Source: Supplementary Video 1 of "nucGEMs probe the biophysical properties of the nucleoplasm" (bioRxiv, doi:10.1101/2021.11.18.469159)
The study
The authors build genetically encoded fluorescent nanoparticles (GEMs), about 40 nm across, from an encapsulin scaffold fused to m-Sapphire, and track them as passive probes of the physical properties of the cell interior in yeasts and mammalian cells. cytGEMs have no targeting signal; nucGEMs carry an added SV40 nuclear localization signal.

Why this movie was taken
It shows the raw particle data in budding yeast (Saccharomyces cerevisiae). Left panel, labelled cytoGEM: cells expressing cytGEMs (cyan). Right panel, labelled nucGEM: cells expressing nucGEMs (cyan), with the nuclear envelope marked by fluorescently tagged Nup49, a nuclear pore protein (magenta; the paper names the tag as ymRuby in one place and mCherry in another). GEMs are expressed from the very weak INO4 promoter. Highly inclined thin illumination (HILO) imaging, 488 nm excitation for GEMs, one frame every 10 ms, 400 frames, about 4 s; the printed clock runs from 0.00 to 3.99 s. Playback is real time. Scale bar 5 µm.

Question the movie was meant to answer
Where in the cells are the two kinds of particle found, and how do they move over a few seconds?

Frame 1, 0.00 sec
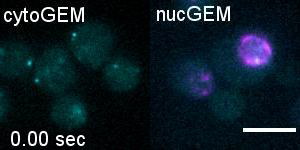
Each budding yeast cell is packed with ribosomes, organelles and macromolecules, and the GEMs test how freely a particle of about 40 nm can move through that crowd. Encapsulin subunits self-assemble into shells, and the weak INO4 promoter keeps them scarce enough to follow singly. Without a targeting signal, cytGEMs should remain in the cytoplasm, because assembled shells are far too large to leak passively through nuclear pores. The SV40 signal recruits importins to nucGEMs, whose subunits probably enter the nucleus before assembling, among chromatin and RNA. Passive particles should jiggle thermally, with crowding, barriers and cellular activity shaping their paths.

At the start, the cytGEM cells hold only a few distinct particles each, several near the cell edge, where the cytoplasm may be squeezed between the plasma membrane and the vacuole or nucleus, although neither organelle is labelled here. The dim fill of each cell could be autofluorescence, out-of-focus GEMs or unassembled subunits. In the nucGEM cells, Nup49 outlines one nucleus strongly and another in patches, and one bright particle overlaps the rim of the stronger nucleus. It could lie inside near the envelope, or above or below it in projection. One frame shows position, not mobility.

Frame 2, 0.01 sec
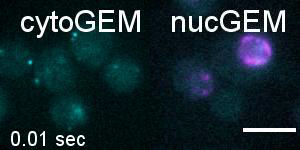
Ten milliseconds gives crowded particles time for only a tiny thermal step. In published yeast measurements, 40 nm GEMs diffuse at a few tenths of a µm²/s, which predicts roughly 0.1 µm per frame as they collide with ribosomes and other macromolecules. The cytGEMs fit this: the bright particles at the edges of two cells, including the one with a fainter neighbour, stay within about 0.1 µm of where they were. That is close to what can be located here, so one step cannot separate diffusion from tethering.

In the strongly outlined nucleus, the nucGEM spot over the Nup49 rim is no longer distinct, while the rim itself persists. A diffusing particle would rarely leave the focal depth in 10 ms unless it was already near its limit, so a small axial step, fluorophore blinking or noise could each explain the loss. The faint signal along the opposite inner side is too far away to be the same particle by ordinary diffusion.

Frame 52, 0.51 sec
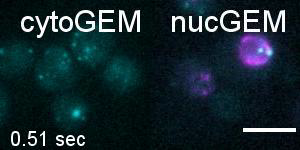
Half a second lets thermal motion carry particles across much of a focal slice. A few tenths of a µm²/s predicts roughly 0.5 µm of axial travel, so most cytGEMs drift in and out of view as they wander. The cytGEM cells reflect this: new particles appear in the upper and middle cells while others dim, so identities are uncertain. Mobility also looks uneven. In the lowest cell, a bright focus blurs and sharpens while wandering about 0.6 µm, close to what free diffusion allows, whereas a faint neighbour stays within about 0.3 µm, perhaps confined by organelles or tethered. The focus could be several GEMs or an aggregate.

In the strongly outlined nucleus, two nucGEMs come into view by 0.26 s. One shifts about half a micrometre along the Nup49 rim; the other comes within about 0.75 µm of it near 0.40–0.44 s, their glows touching but both still resolved, and then draws back inside. This supports nuclear localization, while the steady Nup49 patterns argue against drift. Chromatin contacts or the envelope might restrict them, but two short paths cannot show that.

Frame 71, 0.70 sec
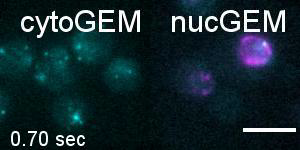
The cytGEMs are being held back to different degrees within a single cytoplasm. Free 40 nm particles should wander about 0.5 µm sideways in 0.19 s, yet one at the edge of the upper cell stays within about 0.1 µm, so it is probably pinned or caged there. In the middle cell, the particle by the left edge moves about 0.3 µm outward by 0.60 s and then returns, as a random walk or a small pocket would allow. In the lowest cell, the bright focus widens to a ring at 0.54–0.57 s, then sharpens about 0.4 µm away. That is probably defocus from axial motion, which weakens the tethering idea, though particles around a vesicle could look similar. Two new particles enter focus in the right-hand cell.

In the strongly outlined nucleus, the nucGEMs overlap again, and one distinct particle remains about 0.7–0.9 µm along the inner side of the Nup49 rim, reached mostly by 0.60 s. The haze inside is probably its partner out of focus. The visible nucGEM signal stays within the nuclear outline.

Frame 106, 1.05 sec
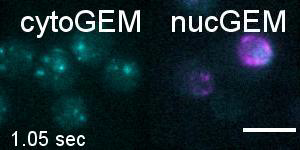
The cytoplasm keeps some particles in place while letting others roam, and the contrast is now clearer. In the upper cytGEM cell, the particle at the edge stays within about 0.1 µm for another 0.35 s, although free diffusion predicts roughly 0.6 µm. This strengthens the case for caging or binding. In the right-hand cell, a particle that becomes bright by 0.76 s wanders about 0.5 µm, close to ordinary diffusion. In the lowest cell, the bright focus spreads into a patch, looks ring-like near 0.93 s and fades by 1.05 s, leaving two weaker spots. Axial movement out of focus probably explains this, further weakening tethering, although dispersal of several GEMs remains possible.

In the strongly outlined nucleus, the nucGEM spot at the Nup49 rim appears about 0.5 µm farther inside at 0.76 s, then near the rim again by 0.82 s. If it is one particle, it is not fixed to the envelope. By 1.05 s only haze remains inside, probably defocused nucGEMs still in the nucleoplasm.

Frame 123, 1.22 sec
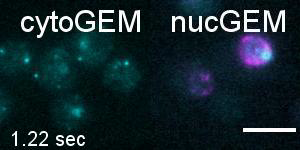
The lowest cytGEM cell now helps settle what became of its bright focus. Its weak spots give way to a brighter patch by 1.14 s, which is compact again by 1.22 s. Particles leaving and re-entering the focal slice explain this better than lasting dispersal, although other GEMs could have arrived. In the right-hand cell, the bright particle moves about 0.6 µm toward the cell edge, blurring and sharpening on the way, as expected for three-dimensional diffusion. By contrast, the upper cell's edge particle still holds its place, and the middle cell's edge particle stays within about 0.3 µm from 1.08 s, possibly in a narrow peripheral space, while the spots deeper in that cell fade into haze.

In the strongly outlined nucleus, nucGEM signal sharpens at the Nup49 rim by 1.16 s, blurs, then returns about 0.4 µm farther inside. This supports reading the earlier haze as defocused particles still in the nucleus. They keep to the same side, perhaps because chromatin or the nucleolus limits them, but so short a walk could do this by chance.

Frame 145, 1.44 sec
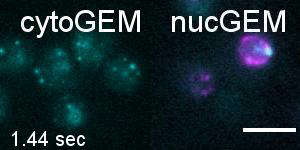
The middle cytGEM cell now shows how the cortical cytoplasm can hold particles without immobilising them. Its edge particle blurs near 1.33 s, then resharpens about 0.4 µm along the periphery, and a second appears about 1 µm further along by 1.37 s. A thin layer beside the vacuole or another organelle could guide both, though neither organelle is marked. The upper cell's edge particle still holds its place, favouring local binding or caging over general cytoplasmic stiffness. In the right-hand cell, the bright particle wanders about 0.7 µm while others enter focus, as ordinary diffusion predicts.

The lowest cell's focus broadens from 1.33 s. By 1.44 s a small sharp spot sits beside a ring-like patch, suggesting at least two GEMs or clusters at different depths.

In the strongly outlined nucleus, the nucGEM signal is hazy at 1.26 s, sharpens at the Nup49 rim by 1.33 s and stays within about 0.3 µm through 1.44 s. Diffusion beside the envelope or brief contact could do this; interior haze may be another particle.

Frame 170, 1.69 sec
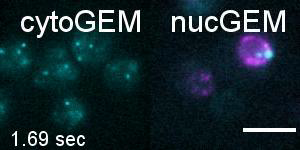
The middle cytGEM cell now shows a particle leaving the cortex. From 1.44 s its upper edge particle works inward about 0.9 µm by 1.65 s in uneven steps, while its neighbour fades into haze. A random walk can produce that run without active transport, and it weakens my earlier suggestion that a thin peripheral layer guides this particle. The upper cell's edge particle still does not move, so binding or caging remains local. In the right-hand cell, distinct particles blur away by 1.61 s and one is sharp by 1.69 s, consistent with focal exchange. The lowest cell's ring-like patch dims, while the small spot beside it disappears and reappears nearby.

In the strongly outlined nucleus, one nucGEM is sharp near the nuclear centre at 1.56 s, then moves about 0.6 µm back toward the rim by 1.65 s. NucGEMs therefore reach the middle of the nucleus, but this one turns back there, and none has been resolved in the half beyond it, so something such as the nucleolus could still keep them to one side. Another shifts along the rim, and a fainter rim spot may be a third.

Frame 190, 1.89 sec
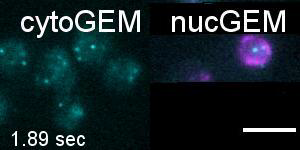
The cytoplasm again holds one cytGEM in place while others only micrometres away roam. In the upper cell, the edge particle keeps its position for another 0.20 s, but another near the cell edge moves about 0.5 µm toward it after 1.79 s. Crowding throughout the cell cannot explain that difference, so local binding or caging remains more likely. In the middle cell, a particle wavers, then travels about 0.8 µm from the interior toward the cell edge, mostly after 1.79 s. In the lowest cell, the small spot moves about 0.65 µm away from the patch while dimming, supporting their being separate particles. These runs are within reach of thermal diffusion and need no motor.

In the strongly outlined nucleus, the nucGEM signal at the rim blurs away, while a particle just inside probably moves inward, is sharp near the centre by 1.76 s and stays within about 0.4 µm. A weaker second particle appears beside it by 1.89 s. Interior exploration is therefore repeated. The missing part of the second nucleus is image dropout.

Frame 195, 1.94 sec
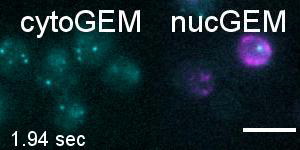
The cytGEMs make about the moves thermal agitation should give them in 50 ms. At a few tenths of a µm²/s, a free particle should wander about 0.25 µm, and the bright particle inside the upper cell, the one at the middle cell's lower edge and the small spot in the lowest cell each shift about 0.2–0.3 µm. In the upper cell, the lower of two edge particles stays within about 0.1 µm, while the one above it moves about 0.2 µm, so caging or binding still looks local. A sharp particle in the right-hand cell blurs away by 1.94 s, probably leaving focus, while several sharpen in the leftmost cell.

In the strongly outlined nucleus, the nucGEM barely moves until 1.91 s, then lies nearly 0.5 µm nearer the rim by 1.93 s. It passes through an intermediate position at 1.92 s, so this could be two successive long thermal steps of about 0.3 and 0.2 µm by one particle. The weaker neighbour sat on that side, so an overlap or exchange of brightness between the two cannot be excluded. The second nucleus is visible again, with its Nup49 patches in place and no distinct nucGEM.

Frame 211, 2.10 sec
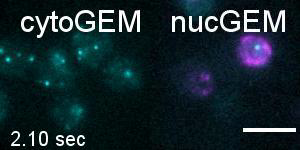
Two nucGEMs share the strongly outlined nucleus. The one that made the large step stays compact where it arrived, and a second, blurred one appears near the Nup49 rim at 1.98–1.99 s, about 0.8 µm away. Because the first spot neither jumps back nor splits in between, the step may simply have been a long thermal move by one particle, although an earlier exchange with the weaker neighbour remains possible. By 2.02 s the signal is a broader spot, and a single interior particle is clear by 2.10 s. The rim particle probably left focus or overlaps it, since diffusion along the optical axis can hide it without nuclear exit.

In the right-hand cytGEM cell, a particle stays within about 0.4 µm but goes from blurred and ring-like to sharp, as expected for mainly axial motion. In the leftmost cell, two neighbours separate, one moving about 0.5 µm outward after 1.99 s, within thermal reach. The middle cell's edge particle, which ran about 0.8 µm earlier, now lingers within 0.3 µm: perhaps transient caging, perhaps chance. The upper cell's lower edge particle still holds its place.

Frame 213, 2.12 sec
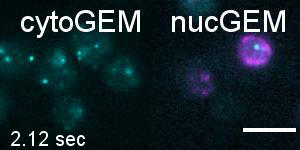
Twenty milliseconds lets crowded particles take only two thermal steps, about 0.15–0.2 µm in all at a few tenths of a µm²/s. The middle cell's edge cytGEM exceeds that typical value, moving about 0.3 µm along the cell edge in two successive steps of roughly 0.15 and 0.2 µm. A random walk readily produces such a run, so no motor is needed, but the move weakens my suggestion that this particle was transiently caged. The bright particle in the right-hand cell shifts about 0.2 µm while dimming, and a fainter spot appears deeper in that cell by 2.12 s, probably another GEM entering focus. In the leftmost cell, one particle sharpens almost in place, as a small axial move could cause.

In the strongly outlined nucleus, the interior nucGEM stays within about 0.1 µm of its position. That is a small step for a free particle but not an unusual one, so it is not evidence of chromatin binding or slower nuclear diffusion.

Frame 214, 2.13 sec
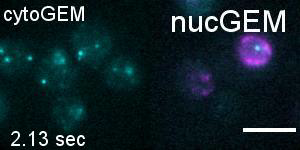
A single 10 ms step again gives both kinds of particle about the thermal move expected in a crowded interior, roughly 0.1 µm. In the middle cell, the edge cytGEM moves about 0.15 µm farther along the edge, making roughly 0.4 µm over three frames. That run is longer than typical, but such runs are expected now and then when many particles are watched, and it further weakens the caging idea for this particle. In the upper cell, the higher of the two edge particles shifts about 0.1 µm while its lower neighbour stays within localization error, still consistent with local binding or caging. The fainter spot in the right-hand cell persists and is more distinct, supporting a second GEM rather than noise.

In the strongly outlined nucleus, the interior nucGEM moves about 0.15 µm, similar to the cytoplasmic steps, so this interval shows no difference in mobility between compartments.

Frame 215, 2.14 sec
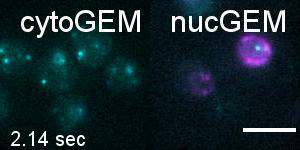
The cytGEMs show how irregular thermal motion is from one 10 ms step to the next. After about 0.4 µm of movement along the cell edge, the middle cell's particle stays within localization error. One such pause does not show renewed caging, but a run that stops so readily fits uncorrelated steps better than steady transport. In the leftmost cell, two particles each shift nearly 0.2 µm in different directions, so the cell as a whole is not drifting. The upper cell's edge pair keeps its arrangement, leaving local binding or caging possible for the lower one. In the right-hand cell, the fainter spot blurs but remains near the same place, which still favours a GEM over noise, though less firmly than in the previous frame.

In the strongly outlined nucleus, the interior nucGEM shifts less than 0.1 µm, an ordinary step that reveals neither chromatin binding nor a difference in mobility from the cytoplasm.

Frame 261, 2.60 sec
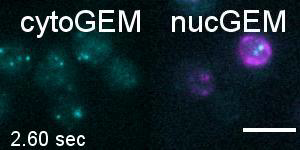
Two nucGEMs move independently inside one nucleus, confirming the earlier two-particle reading. Overlapping near the Nup49 rim at 2.22 s, they separate by 2.29 s, lie about 1.1–1.3 µm apart at 2.45–2.52 s and about 0.6 µm apart at 2.60 s. Both stay within the Nup49 outline, and their changing separation argues against whole-nucleus drift or a shared tether. Two much fainter sharp spots show briefly outside the marked nuclei around 2.50–2.58 s, one about 1.9 µm beyond this nucleus and one at the far edge of the second marked cell. They may be nucGEMs assembled in the cytoplasm, so import is probably not complete.

In the middle cytGEM cell, the particle near the edge moves about 0.5 µm outward by 2.22 s, lingers until 2.37 s, then drifts back and disappears. That reversal favours diffusion over transport. The lowest cell's main focus stays within about 0.4 µm while sharpening, and the right-hand particle blurs into a ring before vanishing, so both move axially. In the upper cell, a bright particle overlaps the held one at 2.22–2.30 s, and by 2.34 s a similar one lies about 0.5 µm farther along the edge. The held particle stays put, so its binding or caging does not trap everything that passes.

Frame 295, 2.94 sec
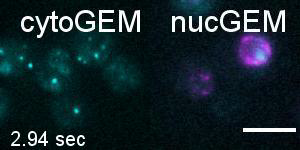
GEMs in the cytoplasm are exchanging with the focal slice while largely following thermal wanderings. In the lower part of the middle cytGEM cell, haze after 2.71 s condenses into a spot by 2.83 s, blurs, and is bright and sharp by 2.94 s, moving only about 0.15 µm sideways. This is probably a particle, or a few, moving axially. In the leftmost cell, one particle moves about 0.6 µm outward between 2.66 and 2.88 s, then nearly stops; its neighbour leaves focus and a broad patch appears nearby. Diffusion covers such a run without a motor. The lowest cell's main focus stays sharp but roams about 0.5 µm, so it is not rigidly tethered. In the upper cell, several GEMs sharpen, while the long-held edge particle still stays within about 0.1 µm.

In the strongly outlined nucleus, the two nucGEMs overlap, so identities are uncertain. Signal nears the Nup49 rim by 2.77 s, blurs, returns about 0.6 µm inward by 2.88 s and ends as a broad patch, still within the envelope and consistent with defocus rather than exit. A faint sharp spot shows again outside this nucleus at 2.91 s, close to where the earlier one lay.

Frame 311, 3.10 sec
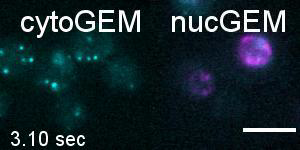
GEMs in the cytoplasm keep moving in and out of focus, and one doubtful signal now resolves. In the leftmost cell, the broad patch condenses into a sharp spot by 3.10 s, so it was probably a defocused GEM. A bright neighbour moves inward about 0.3 µm by 2.99 s, then outward, a reversal that suits diffusion better than transport. In the middle cell, a faint second GEM near the bright one moves about 0.7 µm after 3.02 s, a long but plausible thermal run; their separation shrinks from about 1.1 to 0.75 µm, so they are not rigidly linked. The lowest cell's focus dims and blurs, probably leaving focus. In the upper cell, the long-held particle stays put while others nearby shift and sharpen along the edge.

In the strongly outlined nucleus, a compact nucGEM near the Nup49 rim at 2.97 s coexists with interior haze, supporting two particles. By 3.10 s the haze lies about 1 µm away on the same side, through movement or focal exchange, still inside the envelope.

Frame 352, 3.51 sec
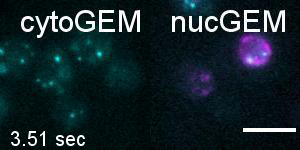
Encounters between cytGEMs prove temporary: in the middle cell, the bright lower focus elongates from 3.17 s and breaks into dimmer spots by 3.30 s, two of them about 1 µm apart by 3.51 s. The focus was therefore probably several overlapping GEMs, not a stable aggregate, though a loose cluster coming apart is possible. The lowest cell's focus blurs, then resharpens about 0.5 µm away. The right-hand cell's particles fade to haze, probably leaving focus. In the upper cell, two particles come within about 0.4 µm of each other before one bright spot remains, while the long-held one dims in place, still apparently caged or bound.

In the strongly outlined nucleus, interior haze resolves into two nucGEMs by 3.40 s, about 1 µm apart, then 1.4 µm by 3.51 s, still within the Nup49 outline. One lies by the rim on a stretch not visited before, so the region open to them is wider than it first seemed. Yet the rest of that nucleus, on the side away from the two brightest Nup49 stretches, has still held no resolved particle, as a nucleolus filling it would explain. A cell at the image edge shows two sharp GEMs by 3.51 s, but without a visible Nup49 outline their compartment is uncertain.

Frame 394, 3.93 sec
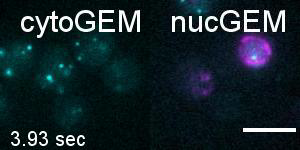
GEMs keep wandering in three dimensions, and a bright focus returns in the middle cytGEM cell. Its dim lower spots dissolve into haze by 3.72 s, then a bright focus appears nearby at 3.79 s and shifts about 0.3 µm by 3.93 s. My inference that the earlier focus was not a stable aggregate now looks too firm: a cluster may have left focus and returned, although different GEMs could overlap there. The same cell's upper particle moves about 0.7 µm inward, as diffusion predicts. In the upper cell, a bright particle moves about 0.8 µm by 3.72 s while keeping about 1 µm from the cell edge, lingers, then blurs out, while the long-held one still stays put, so caging or binding there lasts for seconds. The lowest cell's focus fades to faint haze.

In the strongly outlined nucleus, nucGEM signal gathers near the Nup49 rim by 3.65 s, blurs in the interior at 3.86 s, then resharpens inside the rim. The nucGEM signal there remains within the envelope as the particles explore it.

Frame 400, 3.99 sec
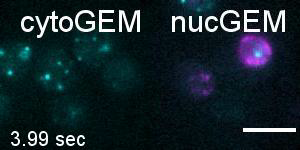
Thermal wandering continues in both compartments to the end. In the strongly outlined nucleus, a nucGEM hovers inside the Nup49 rim until 3.96 s, then moves about 0.4 µm inward by 3.99 s, while the interior haze merges into an elongated spot, probably another GEM overlapping it.

In the middle cytGEM cell, faint spots lie about 0.5 µm from the bright focus, first on one side and from 3.97 s on the other. The switch is too large for one 10 ms step, so these are probably different GEMs changing depth. The focus itself shifts only about 0.2 µm, and a hazy particle below it sharpens. In the upper cell, the long-held particle stays within about 0.1 µm, while the one above it shifts about 0.35 µm.

Over the four seconds, distinct nucGEMs in this nucleus stay within its outline but have been resolved in only about half of it; the side away from the two brightest Nup49 stretches stayed empty. The nucleolus probably fills much of that side: in fission yeast, time projections show nuclear GEMs excluded from it [PMC9410708]. The cytGEMs mix roaming with local caging or binding. One clearly outlined nucleus cannot establish whether mobility differs between compartments.

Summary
Encapsulin shells about 40 nm across report how the crowded cell interior lets passive particles move. Scarce cytGEMs and nucGEMs are visible from 0.00 s; over 0.5–4 s they sharpen, blur and vanish, mostly as they cross the focal slice. Both take steps of roughly 0.1 µm per 10 ms, as expected from published budding yeast values of 0.24–0.36 µm²/s [PMC10274794], with no sustained directed transport evident.

Cytoplasmic mobility is uneven. In the middle cytGEM cell, a particle runs along the cell edge at 2.12–2.13 s, pauses, moves outward by 2.22 s and reverses after 2.37 s. In the upper cell, another keeps within about 0.1 µm throughout, faintly from 0.00 s and clearly from about 0.5 s, suggesting binding or caging.

In the strongly outlined nucleus, nucGEM signal nears the Nup49 rim by 1.22 s and is inside at 2.10 s. Two particles are about 1.1 µm apart by 2.45 s and 1.4 µm by 3.51 s. Changing separations with a steady rim indicate independent movement, not nuclear drift. They are resolved in only about half of that nucleus.

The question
The movie answers partly. NucGEM location is clear in one nucleus: its distinct particles stay within the Nup49 outline, near the rim at 1.22 s and inside at 2.10, 2.60 and 3.99 s. Projection cannot exclude particles just above or below. Targeting may not be complete, because faint spots appear outside the marked nuclei at about 2.50–2.58 and 2.91 s, and the second marked nucleus shows no distinct nucGEM. CytGEMs occupy cell edges and interiors, but their nuclei are unmarked, so nuclear exclusion is not shown.

Both kinds wander irregularly, as 1.94–2.14 s and 2.60 s show, consistent with thermal diffusion. Lost focus and overlap make identities uncertain over seconds. Comparing mobility between compartments needs many tracks.

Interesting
NucGEMs cross one half of the strongly outlined nucleus repeatedly, reaching its centre at 1.56 s, but none is resolved in the half away from the two brightest Nup49 stretches. Nucleolar exclusion is the likely cause: it is seen in fission yeast [PMC9410708], and the budding yeast nucleolus fills about a third of the nucleus [PMC5201014]. I am confident of the empty region, but not of its identity, with so few particles. A nucleolar marker would settle it.

The upper cell's stationary spot is as sharp as mobile GEMs and stays put while neighbours roam; one passes over it at 2.22–2.30 s. This could mean binding to a fixed structure or a small cage. I am confident it is nearly immobile, but not of the cause or that it is a GEM. GEM-free controls and organelle markers could test this.

The lowest cell's broad focus spreads and resharpens repeatedly while roaming just under 1 µm, then fades after about 3.1 s. It could be a loose cluster or several GEMs in one pocket. Three-dimensional tracking and intensity calibration would help.

The diffuse fill outside the nuclei of nucGEM cells falls by about half over the movie, and it falls in the right-hand and lowest cytGEM cells but hardly in the leftmost and middle ones. Bleaching may explain the first, while particles leaving or entering focus may explain the uneven second; confidence is low. Raw intensities from GEM-free cells would separate these.

